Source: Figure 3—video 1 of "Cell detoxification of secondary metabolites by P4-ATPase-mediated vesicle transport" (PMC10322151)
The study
The authors work on the insect-pathogenic fungus Beauveria bassiana, which tolerates the drugs cyclosporine A and FK506. They study a P4-ATPase (a membrane protein of the lipid flippase family) called BbCrpa, using mutants, tagged proteins and fluorescently labelled drugs.

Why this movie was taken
It is part of the description of where BbCrpa is in living cells. Hyphae, 48-72 h old, express BbCrpa with eGFP at its N-terminus (green). FM4-64 (red) is a membrane dye the authors use to stain membranes of vesicles, prevacuolar compartments and vacuoles. No drug is mentioned for this movie; whether the host strain is wild-type or the BbCRPA knockout is not stated. Single merged panel, confocal microscopy. A white box marks one region; the caption does not explain it. About 1 s per image pair; the printed clock runs from 7 min 20.7 s to 10 min 42.4 s, and its zero is not defined. Scale bar 5 µm.

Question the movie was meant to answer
Where are the green and red signals relative to each other, and does either change position over time?

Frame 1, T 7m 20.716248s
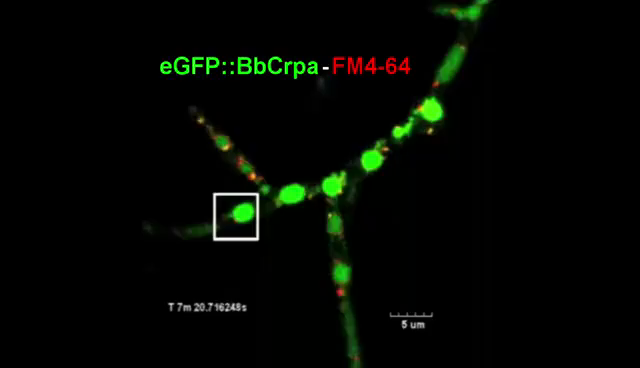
These are branching hyphae of Beauveria bassiana, whose compartments exchange membrane by vesicle traffic. BbCrpa belongs to the P4-ATPases, which in yeast move phospholipids to the cytosolic leaflet and take part in traffic between the trans-Golgi network, plasma membrane and endosomes (PMC6742660). FM4-64 enters fungal membranes from outside and is typically carried by endocytosis through endosomes and prevacuolar compartments to the vacuole. Following both asks whether BbCrpa shares this route and whether its carriers move or deliver to vacuoles.

At this moment most eGFP::BbCrpa signal sits in rounded bodies about 2–3.5 µm across, strung along the main hypha and probably vacuoles. The signal fills them, as it would if tagged protein, or eGFP cut from it, had reached the lumen. Saturation could hide a membrane rim in these bright bodies, but the dimmer, unsaturated bodies of the side branches are also brightest at their centres and show no eGFP rim, which supports filling. Smaller eGFP-bearing buds and a beaded, tubular structure lie beside and between them, possibly prevacuolar compartments or small vacuoles. FM4-64 labels mainly small puncta against these bodies, some also carrying eGFP, so the two markers overlap only partly. One side branch, that nearest the boxed segment, is richest in FM4-64 puncta; there FM4-64 also forms a crescent along the rim of an eGFP-filled body, as expected of vacuolar membrane or of small compartments pressed against it. One frame cannot show whether the adjoining structures are fusing, budding or merely touching.

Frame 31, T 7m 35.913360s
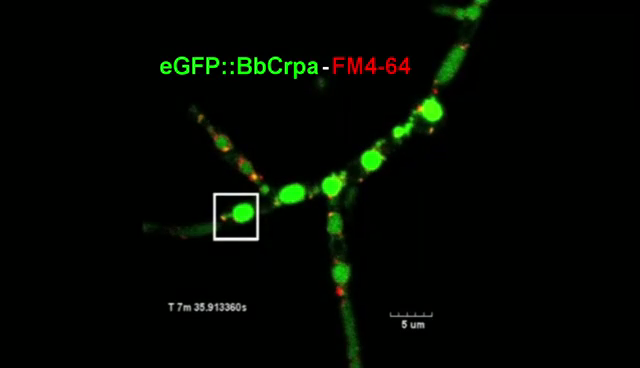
The hypha keeps its large, probably vacuolar compartments in place over these 15 s, while smaller carriers around them change. The clearest case is in the boxed segment: a barely visible punctum about 1.3 µm from the edge of the eGFP::BbCrpa-filled body brightens strongly within about 6 s, then more slowly, and stays there carrying both BbCrpa and FM4-64. A thin eGFP-bearing strand lies between it and the body. This fits an endosome or prevacuolar compartment tethered near a vacuole, but the strand could also be a vacuolar tubule or small vesicles in a row. Because the punctum brightens almost in place, it probably rose into the thin confocal plane rather than formed or gained cargo there. A weak FM4-64 spot on the body's rim facing it fades within 2–3 s of the start, as the punctum appears, and a similar rim spot returns for a few seconds near 7m 33s; a hop between the two places is therefore not excluded, and FM4-64-bearing membrane evidently visits this rim.

Elsewhere, FM4-64 puncta shift slightly at the ends of the elongated compartment, one appears on the opposite rim of the boxed body for about 3 s, and one appears beside the main hypha near the branch point. Most other puncta hold their positions against the large bodies, suggesting lasting contact. No punctum visibly merges with a body, so delivery is not yet shown.

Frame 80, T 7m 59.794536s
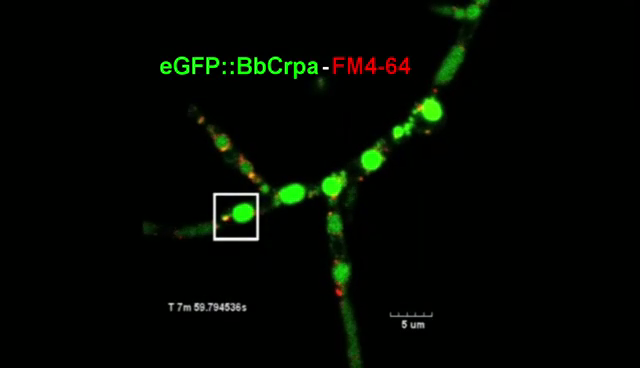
The hypha keeps its contacts between small carriers and large compartments for another 24 s, again without visible delivery. In the boxed segment, the punctum carrying both BbCrpa and FM4-64 stays beside the eGFP-filled body. It becomes brighter and more evenly mixed, and ends only about 0.2 µm closer. The eGFP strand between them thins but the punctum does not drift away, which fits a tethered endosome or prevacuolar compartment better than a freely travelling vesicle. Fainter FM4-64-bearing material appears repeatedly for a second or two in the gap between punctum and body, so more than one small membrane probably lies there. Whether any of them is continuous with the body remains unresolved.

An FM4-64-bearing spot also comes and goes on the opposite side of this body, and another settles at the end of the neighbouring dim compartment. They may have arrived along the hypha or moved into the focal plane. In the FM4-64-rich side branch, the puncta rearrange slightly between the eGFP bodies but remain clustered, and the FM4-64 crescent on one body's rim persists. Around the saturated bodies of the main hypha FM4-64 does not visibly spread, so the two markers still share only some small compartments. Dark rounded spaces faintly outlined by eGFP also lie between bodies in the side branches; they could be nuclei, or vacuoles lacking lumenal eGFP.

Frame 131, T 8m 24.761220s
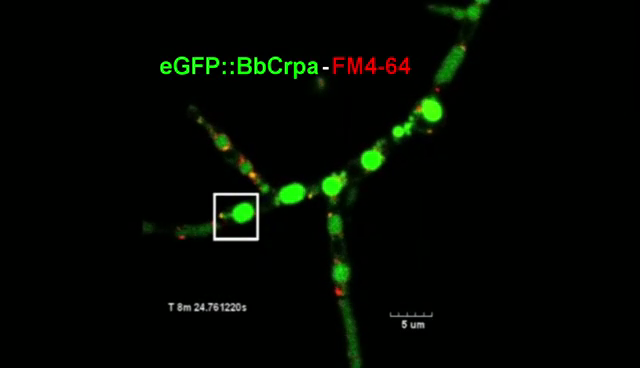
The punctum carrying both BbCrpa and FM4-64 in the boxed segment moves away from the eGFP-filled body while apparently remaining linked to it. It holds nearly still for about 16 s, then shifts roughly 0.5 µm outward within about 5 s, ending smaller and dimmer. An eGFP-bearing strand, clear again after its earlier thinning, still spans the gap. This fits a flexible tether or thin vacuolar tubule with a small endosome or prevacuolar compartment at its end, probably pulled by the cytoskeleton or carried by cytoplasmic flow. The dimming could mean tilting out of the focal plane or transfer of material through the strand, but the body gains no visible FM4-64, so transfer is not shown.

Elsewhere, an FM4-64 spot brightens at the far end of the neighbouring elongated compartment, and the one beside the main hypha near the branch point is lost from view. The large vacuole-like bodies stay fixed, so movement remains confined to small compartments.

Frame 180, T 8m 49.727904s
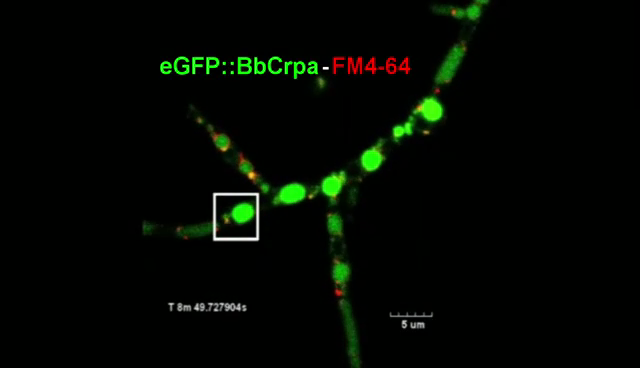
The small compartment carrying both BbCrpa and FM4-64 in the boxed segment reverses its earlier outward move. It holds at the far end of its eGFP-bearing strand for about 20 s, almost vanishing for a second or two near 8m 30s, probably by tilting out of focus. Then within about 4–5 s it shifts roughly 0.6 µm, inward and sideways, which brings it only about 0.3 µm nearer the body. The extended strand gives way to an irregular cluster, with eGFP concentrated toward the line of the strand and FM4-64 displaced to the side. Long pauses with quick steps in opposite directions favour a flexible tether or tubule, perhaps recoiling or pulled by cytoskeletal motors, over steady flow. The strand could instead have broken or tilted out of focus, or the punctum could be sliding off a separate eGFP-bearing compartment. The cluster remains distinct from the body, which gains no visible FM4-64, so this is approach without shown fusion.

FM4-64 puncta also redistribute at the far end of the neighbouring elongated compartment, one becomes prominent in the short side branch at the far end of the main hypha, and a faint spot returns beside the main hypha near the branch point. The large, probably vacuolar bodies stay fixed and eGFP-filled, so BbCrpa's main pool remains stable while small compartments around it move.

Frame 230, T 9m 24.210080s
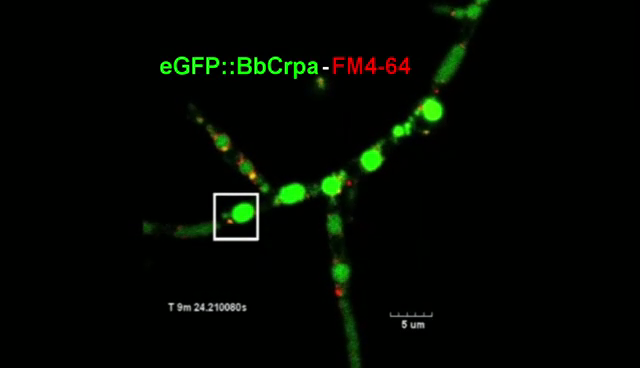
The boxed segment now separates BbCrpa-bearing membranes that earlier looked like a single tethered unit. Within about 3 s the irregular cluster splits into an eGFP-bearing bud that stays beside the eGFP-filled body and a punctum carrying FM4-64 with some eGFP. Over the next few seconds the punctum moves away from the bud, to about 1.2 µm, and slightly farther from the body. It then comes back to about 0.6–0.7 µm from the body's edge by 9m 07s, though only one image falls between 9m 01s and 9m 13s, so the speed and path of this return are unknown. It jitters near the edge until the end, once stretching toward the bud and body for a few seconds near 9m 17s. The split weakens my earlier reading of a tubule with the punctum at its tip: the strand may belong to a separate small compartment, or the link has broken or left focus. An endosome or prevacuolar compartment approaching a vacuole would fit, but the punctum remains distinct and FM4-64 does not spread around the body, so fusion is still not shown.

Near the branch point, an FM4-64 spot with little eGFP is clear from 9m 07s, beside a spot carrying both markers, and persists with varying brightness. It may be an endosome lacking BbCrpa, arriving or rising into focus. The large bodies stay fixed.

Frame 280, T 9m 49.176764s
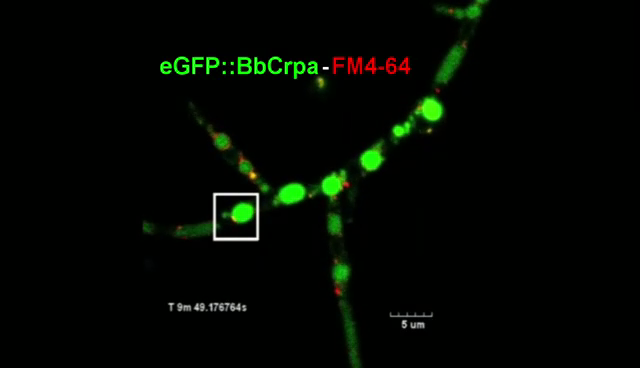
The punctum carrying FM4-64 and some BbCrpa in the boxed segment now reaches the eGFP-filled body. After hovering beside it, the punctum steps inward by roughly 0.5 µm in about 1 s, near 9m 27s, closing the visible gap, and then stays on the rim for the remaining 22 s. A quick approach followed by a long hold fits an endosome or prevacuolar compartment docking at a vacuole. In yeast, tethering complexes and SNAREs hold such membranes together before fusion, and similar machinery may act here. The punctum remains a discrete cap and FM4-64 does not spread around the rim, so full merging is not shown. That does not exclude brief transfer: in yeast, prevacuolar endosomes appear to deliver cargo by kiss-and-run events and survive as puncta (PMC7338053). Its stronger apparent overlap with eGFP may be blur from the bright body rather than added BbCrpa. The eGFP-bearing bud stays behind, supporting a separate compartment rather than a tether to the punctum.

Near the branch point, the FM4-64 spot with little eGFP hovers, then edges about 0.3 µm toward its neighbouring body in the last several seconds, coming up against the small eGFP-bearing compartments beside it. In the FM4-64-rich side branch, the FM4-64 crescent on one body's rim fades over 10–15 s while a nearby punctum keeps its brightness; that membrane may have moved out of focus or away. The large bodies stay fixed.

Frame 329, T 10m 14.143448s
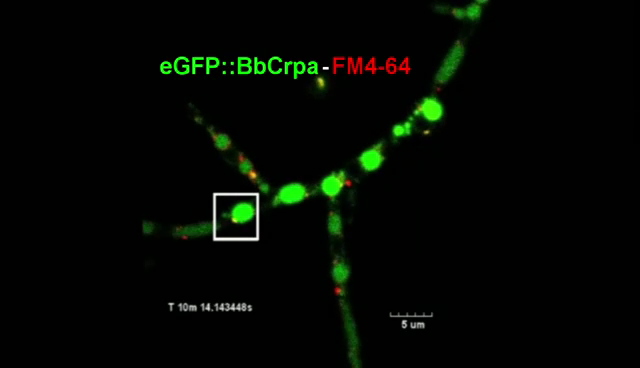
The compartment carrying FM4-64 and some BbCrpa stays on the rim of the boxed eGFP-filled body for another 25 s. It is not locked in place: near 9m 53s it slides about 0.4 µm along the rim toward the eGFP-bearing bud and dims, stays there for some 10 s with a brief FM4-64-bearing extension outward, then slides back and ends as a compact cap. With the previous hold, contact has lasted about 47 s, which favours stable but mobile docking over a chance encounter. FM4-64 still does not spread beyond the cap, so fusion remains unshown. The bud persists separately.

Near the branch point, the FM4-64 spot with little eGFP does not settle on its body: at about 9m 56s it backs off by about 0.3 µm and then hovers there, so its approach was passing, perhaps on a looser tether.

In the lower branch, the FM4-64 cluster next to a dim eGFP body fades while a spot with both markers appears between them for several seconds; the cluster then returns as a bright, compact punctum. Small compartments probably jostle or move through focus here, though brief material exchange is possible. The large bodies stay fixed.

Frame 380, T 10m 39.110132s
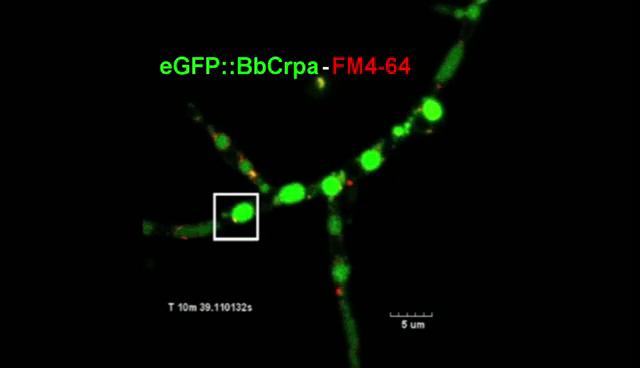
The boxed compartment carrying FM4-64 and some BbCrpa stays on the rim of the eGFP-filled body for another 25 s, bringing contact to about 72 s. It remains a compact cap with only slight jitter, and FM4-64 still does not spread along the rim, so this is stable docking without shown fusion. The eGFP-bearing bud also keeps its place.

The FM4-64 spot near the branch point hovers beside its body without settling, and the lower-branch punctum stays compact, giving no further sign of the material exchange I raised. Fainter puncta come and go, probably through focus.

Over the movie, BbCrpa's large pool stays fixed while small compartments, some sharing FM4-64, move; one of them, in the boxed segment, approaches and holds against a body. Slow brightening of the dim compartment beside the boxed segment, with dimming at the opposite end of the main hypha, points to a gradual tilt through focus rather than BbCrpa moving between segments. P4-ATPase N-termini normally face the cytosol, so if eGFP truly fills vacuole lumens, tagged BbCrpa probably entered inside vesicles formed in prevacuolar compartments or by autophagy. Docking fits the first route but does not demonstrate it.

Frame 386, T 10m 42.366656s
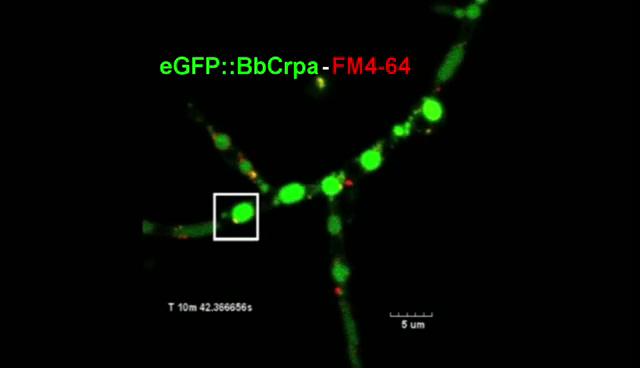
The hypha does not visibly change over these last 3 s. The compartment carrying FM4-64 and some BbCrpa stays as a cap on the rim of the boxed eGFP-filled body, so the movie ends with it still in contact and distinct after about 75 s. In isolated yeast vacuoles, docking and membrane merging are separable steps (PMC3260307), and yeast prevacuolar endosomes appear to transfer cargo by kiss-and-run while persisting as puncta (PMC7338053). A pause before fusion, brief partial transfers or a lasting contact that never fuses would all look like this, and the recording cannot tell them apart.

The FM4-64 puncta near the branch point and in the lower branch, both with little eGFP, only jitter beside their bodies. BbCrpa and FM4-64 therefore still share some small compartments but not others, and the large, probably vacuolar pool of eGFP stays put.

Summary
In fungal hyphae, small endosomal carriers bring membrane to vacuoles; this movie of *B. bassiana* shows one probable approach and docking, without shown fusion. Throughout, most eGFP::BbCrpa signal stays in fixed, filled bodies, probably vacuoles, while small compartments beside them carry BbCrpa, FM4-64 or both. In the boxed segment, a punctum with both markers brightens beside a large body between 7m 21s and 7m 36s, probably by entering focus. It steps about 0.45 µm outward near 8m 18s, then shifts back and sideways by 8m 50s. By 8m 52s it has split from an eGFP-bearing bud, so the strand that seemed to tether it may have been a separate compartment. It returns near the body by 9m 07s, steps onto its rim in about 1 s near 9m 27s, and stays until 10m 42s, about 75 s, sliding about 0.4 µm along the rim and back. That fits an endosome or prevacuolar compartment docking at a vacuole, but it remains a discrete cap, so neither fusion nor cargo delivery is shown. Other puncta mostly jitter; one near the branch point edges closer, backs off and hovers. An FM4-64 crescent on one side-branch body fades from about 9m 36s, with no visible gain by that body.

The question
The movie answers this partly. BbCrpa and FM4-64 overlap only in some small compartments: the boxed punctum (8m 00s) and several in the FM4-64-rich side branch carry both. FM4-64 with little eGFP marks puncta near the branch point (9m 07s onward) and in the lower branch, while the large bodies are mainly eGFP-filled, with FM4-64 at their edges. Small compartments change position, most clearly the boxed punctum, which is apart from the body at 8m 00s and 9m 24s and against it at 10m 14s and 10m 42s. The large bodies do not move detectably. A single confocal plane with slow focal tilt, bright eGFP, a recording gap near 9m 01–13s and unproven compartment identities leave true colocalization and fusion unresolved.

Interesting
1. The large bodies look filled with eGFP, although P4-ATPase N-termini normally face the cytosol. BbCrpa may enter vacuoles by multivesicular-body sorting or autophagy, or free eGFP may be cleaved off. Confidence in filling is fairly high, because the unsaturated side-branch bodies are also brightest at the centre without an eGFP rim; confidence in the route is low. A lumenal dye, blots for free eGFP, and ESCRT or *atg* mutants would test this.

2. The boxed contact lasts about 75 s without visible fusion. It could be a pause before fusion, a lasting contact site, or repeated kiss-and-run transfer, as inferred in yeast, where prevacuolar endosomes persist (PMC7338053). Confidence is high for the apposition but low for its meaning. Longer, faster 3D imaging with a lumenal cargo and Rab7 or HOPS markers, bleaching of the vacuole to reveal transfer, and mutants lacking tethers could separate these.

3. Bodies in the main hypha hold more eGFP than those in side branches, while one side branch is rich in FM4-64 puncta, some bordering its bodies. Vacuole age, pH or degradation may differ between segments. Confidence is moderate, since focus contributes: some regions slowly brighten and others dim during the movie. Z-stacks, a pH-insensitive tag and comparison across many hyphae would test it.

